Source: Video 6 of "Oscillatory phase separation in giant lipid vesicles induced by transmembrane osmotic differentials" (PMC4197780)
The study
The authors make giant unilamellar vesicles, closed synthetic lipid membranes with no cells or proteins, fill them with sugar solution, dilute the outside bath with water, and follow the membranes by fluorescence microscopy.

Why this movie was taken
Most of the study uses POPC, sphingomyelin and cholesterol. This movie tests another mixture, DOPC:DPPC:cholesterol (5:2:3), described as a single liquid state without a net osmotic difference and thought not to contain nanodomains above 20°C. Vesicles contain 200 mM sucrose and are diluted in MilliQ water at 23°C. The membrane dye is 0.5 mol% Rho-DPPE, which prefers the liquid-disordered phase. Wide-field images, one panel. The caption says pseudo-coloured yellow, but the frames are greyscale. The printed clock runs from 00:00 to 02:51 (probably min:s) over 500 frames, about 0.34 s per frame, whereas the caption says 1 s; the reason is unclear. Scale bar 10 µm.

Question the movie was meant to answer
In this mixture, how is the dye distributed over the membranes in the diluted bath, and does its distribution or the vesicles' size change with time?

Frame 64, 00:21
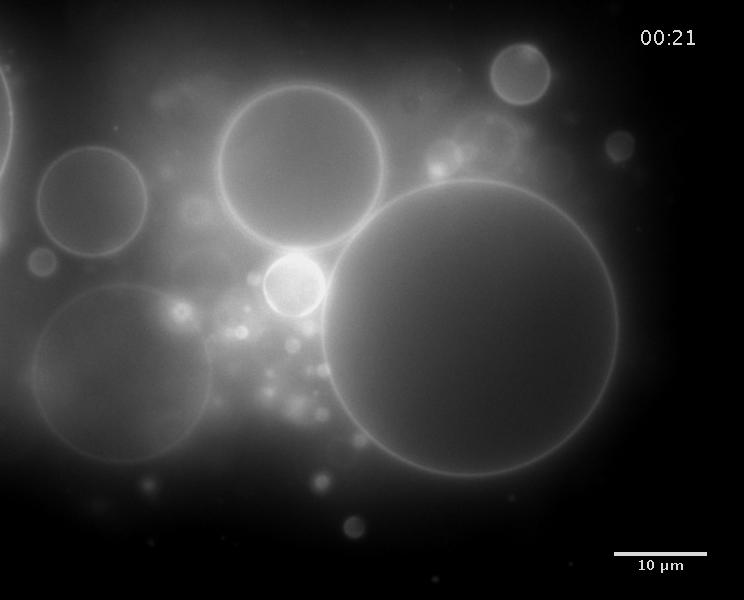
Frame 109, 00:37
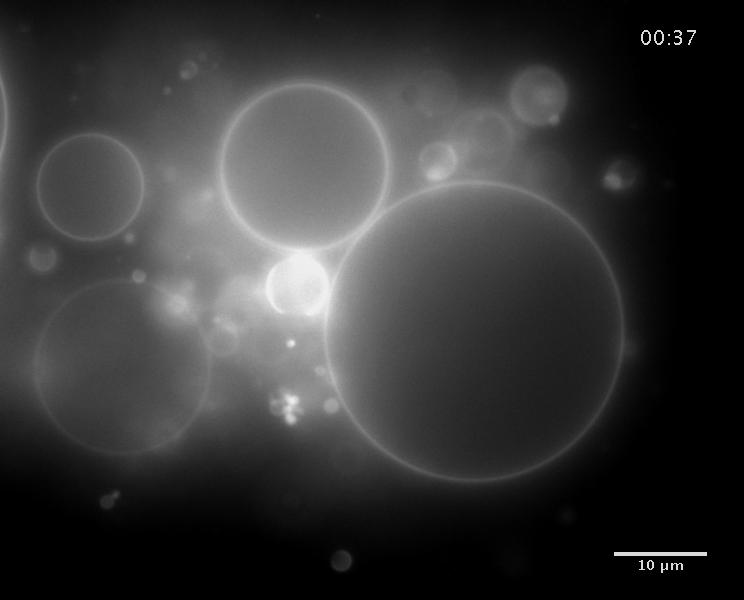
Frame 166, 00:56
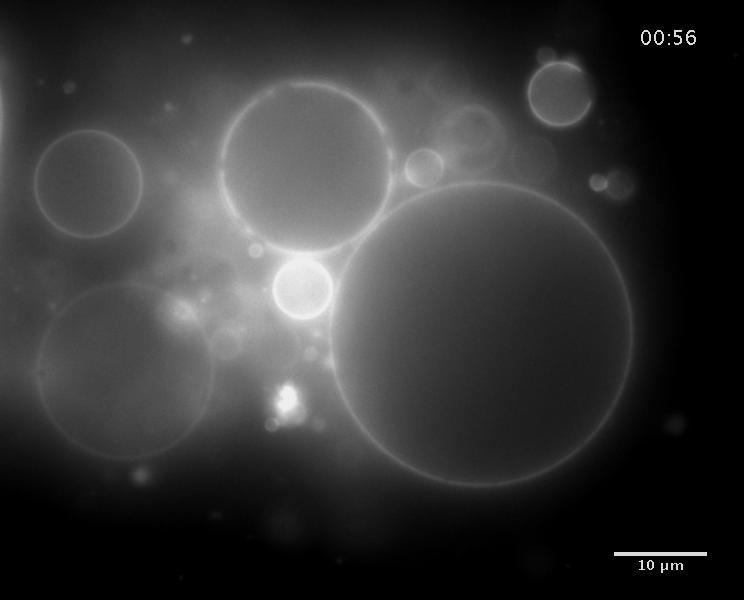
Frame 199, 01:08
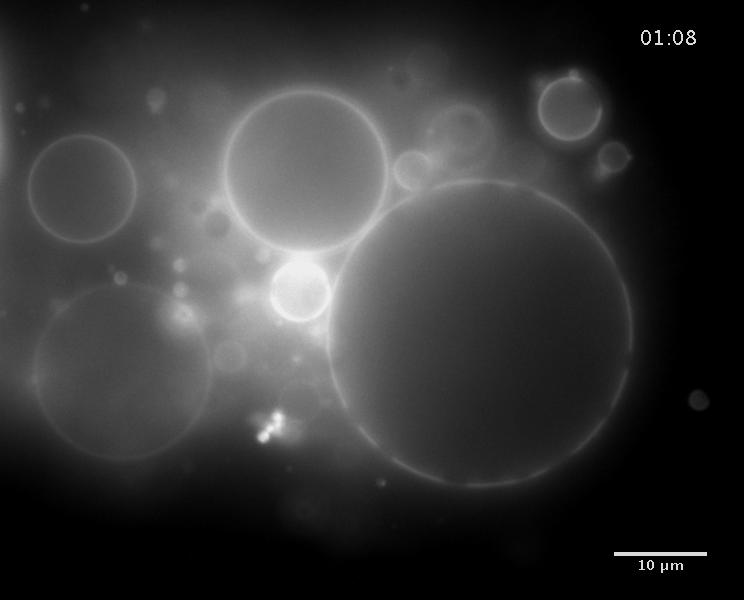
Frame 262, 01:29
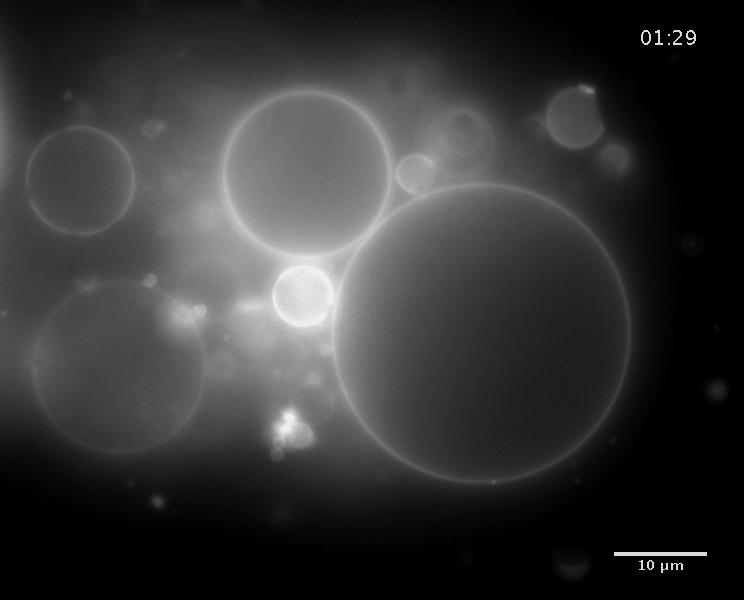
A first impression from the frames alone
Swelling slows per burst by about the same fraction as the volume lost, as if each burst ejects well-mixed lumen. Measured in the notes: the largest vesicle loses about 11% of its volume per drop and its next swelling is about 14% slower; the neighbour loses about 14-16% per drop and has slowed by about a quarter after two drops (14-16% twice predicts roughly 26-29%). Inference: if outflow carries sucrose at the lumen concentration and water refills the loss, the internal concentration and osmotic drive fall by that same fraction. The match turns a qualitative slowing into a bookkeeping test with no free parameter. Ratios do not depend on the uncertain clock, if frame spacing is constant.

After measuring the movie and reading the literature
Bursting vesicles refill about 15% slower each time
Two sugar-filled membrane bubbles in diluted water each swell about 15% more slowly after every burst, which fits sugar being lost with the ejected fluid, but the slowing equals the ejected share in only one of the two, so this simple account is not proved.

Giant vesicles full of sucrose, placed in nearly pure water, swell, tear, spill and reseal. The first reader proposed that each spill lowers the next swelling rate by exactly the share of volume lost, as if well-mixed lumen were ejected and water refilled the gap. The direct test, a visible lumen solute, cannot be run here. The indirect tests gave a mixed answer.

The slowing is real in 2 of 2 well-focused vesicles. The largest burst three times, losing 10.6-11.5% of its volume; the neighbour burst four times, losing 12.7-15.9%. Over all cycles the swelling rate falls by a factor of 0.850±0.005 per burst in the largest and 0.855-0.863 in the neighbour. A constant rate is excluded. Both swell at nearly the same speed in radius despite a nearly two-fold size difference, as water entry limited by the membrane predicts. The likely, but unseen, cause is the known one: each burst lets out sucrose.

The exact match holds in 1 of 2. In the neighbour, rate scales with retained volume to the power 0.95±0.09. In the largest the power is 1.45±0.05, and 1.30-1.56 with other outline definitions and with domain-rich frames removed. At small radii its ratios match (0.88, 0.87); at larger radii they do not (0.80-0.81 against 0.89).

A second test also goes against the simple account. Expelling well-mixed fluid does not change the concentration left inside; dilution comes with refilling. Swelling should slow smoothly within each cycle, without a step at the burst. The largest vesicle keeps or gains speed while filling and is slower after 3 of 3 bursts. In the neighbour this test is undecided. Stretch-raised permeability, sugar in the bath, extra diffusion through the pore or a slow focus bias could each contribute. A shared decline with time, masked by stretch, fits as well and is not excluded, because the two vesicles burst at similar rates.

None of five other movies allows a repeat. Figure 4 offers loose support from another mixture: periods rise about 5-10% per cycle beside a roughly 9% volume step (bars read by eye).

The source paper already says that each rupture releases a fraction of solute, that the drive weakens and that periods lengthen, and sketches a stepped pressure. In the parts read it does not compare swelling rate with volume ejected. Its estimate of about 1/e solute loss per burst is much larger than the 15% slowing here. This is a rough quantification of a known mechanism in two vesicles, not a parameter-free proof.

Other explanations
1. Same bookkeeping plus bath sugar and stretch-raised permeability (about 35% as the reason A departs). For: adding both takes A's fit from rms 0.072 to 0.051 px. Against: two more parameters; A needs an outside level of 0.19-0.26 of the starting inside level, B about zero. Methods' 5 µl into 200 µl gives about 5 mM outside, so A would have to hold about 19-26 mM already. Neither quantity was measured.

2. Extra solute loss by diffusion through the open pore (about 25% for A). For: A's factor 0.85 against 0.89 leaves 4-5% extra per burst, and a downward step at the burst fits. Against: B shows no excess. The paper's estimate of about 1/e diffusive loss per cycle is far above 15%, though for a 10 µm vesicle with an assumed 5 µm pore.

3. Shared smooth decline with time, unrelated to bursts (about 20%). For: one exponential of 0.0008-0.0010 per frame fits A and B about as well. Against: A's slope does not fall within cycles unless stretch-dependent permeability cancels the decline; that combined model ties the best (rms 0.051 px), so this rival is not excluded. A and B burst at similar rates and cannot separate it.

4. Tracking, focus or frame artefact (about 5% for the slowing itself, perhaps 20% for A's excess). For: domains brighten the rim late in cycles; dropping those frames lowers A's exponent to about 1.3; B dips for about 15 frames after two bursts. Against: three outline definitions agree for A, its kymograph is clean, no frames are duplicated. A slow focus bias was not tested.

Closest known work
Nearest opened: PMC4197780 (source). Same experiment and same qualitative idea: partial solute release, weakening drive, periods plotted. What is left as new is only the number: rate factor per burst against volume retained, in two vesicles of this mixture.

PMC5082891 (nystatin, 2016; opened, passages): model coupling volume and solute flow through tension pores, citing earlier giant-vesicle work. Same kind of bookkeeping; differs in nystatin pores and in no per-burst slowing in the passages read.

PMC10859933 (osmotic stress cycles, 2024; opened, passages): restates that each poration releases a small share of solute and lowers the differential; no rate test in the passages read.

PMC7750460 (hypotonic cell ruptures, 2020; not opened, abstract only): model of ruptures in sugar solutions, in cells.

Leads from memory, not tested: Chabanon et al. 2017 on pulsatile vesicles, and Koslov-Markin, Idiart-Levin and Popescu models. Searches did not return them, so a quantitative prediction of this kind may well exist in print.

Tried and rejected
Vesicles C, D and E: out of focus or with tracker jumps, not used; the raw slopes of C (30.5, 4.2, 18.4) and E (46, 12, 5, 9) do not follow the claim, but are not reliable either way. F: one clean burst, change within error. Radius tracking in Videos 2, 3 and 7: unusable. Constant swelling rate: rejected (rms 0.144 px in A, 0.207 in B, against about 0.05 and 0.13 for the best models). One outside concentration for both: A 0.19±0.05, B -0.04±0.09, about two standard errors apart, not decisive. Tracking artefact as the cause of A's mismatch: not supported by three outline definitions. Edge tracking of B: unreliable, not used.

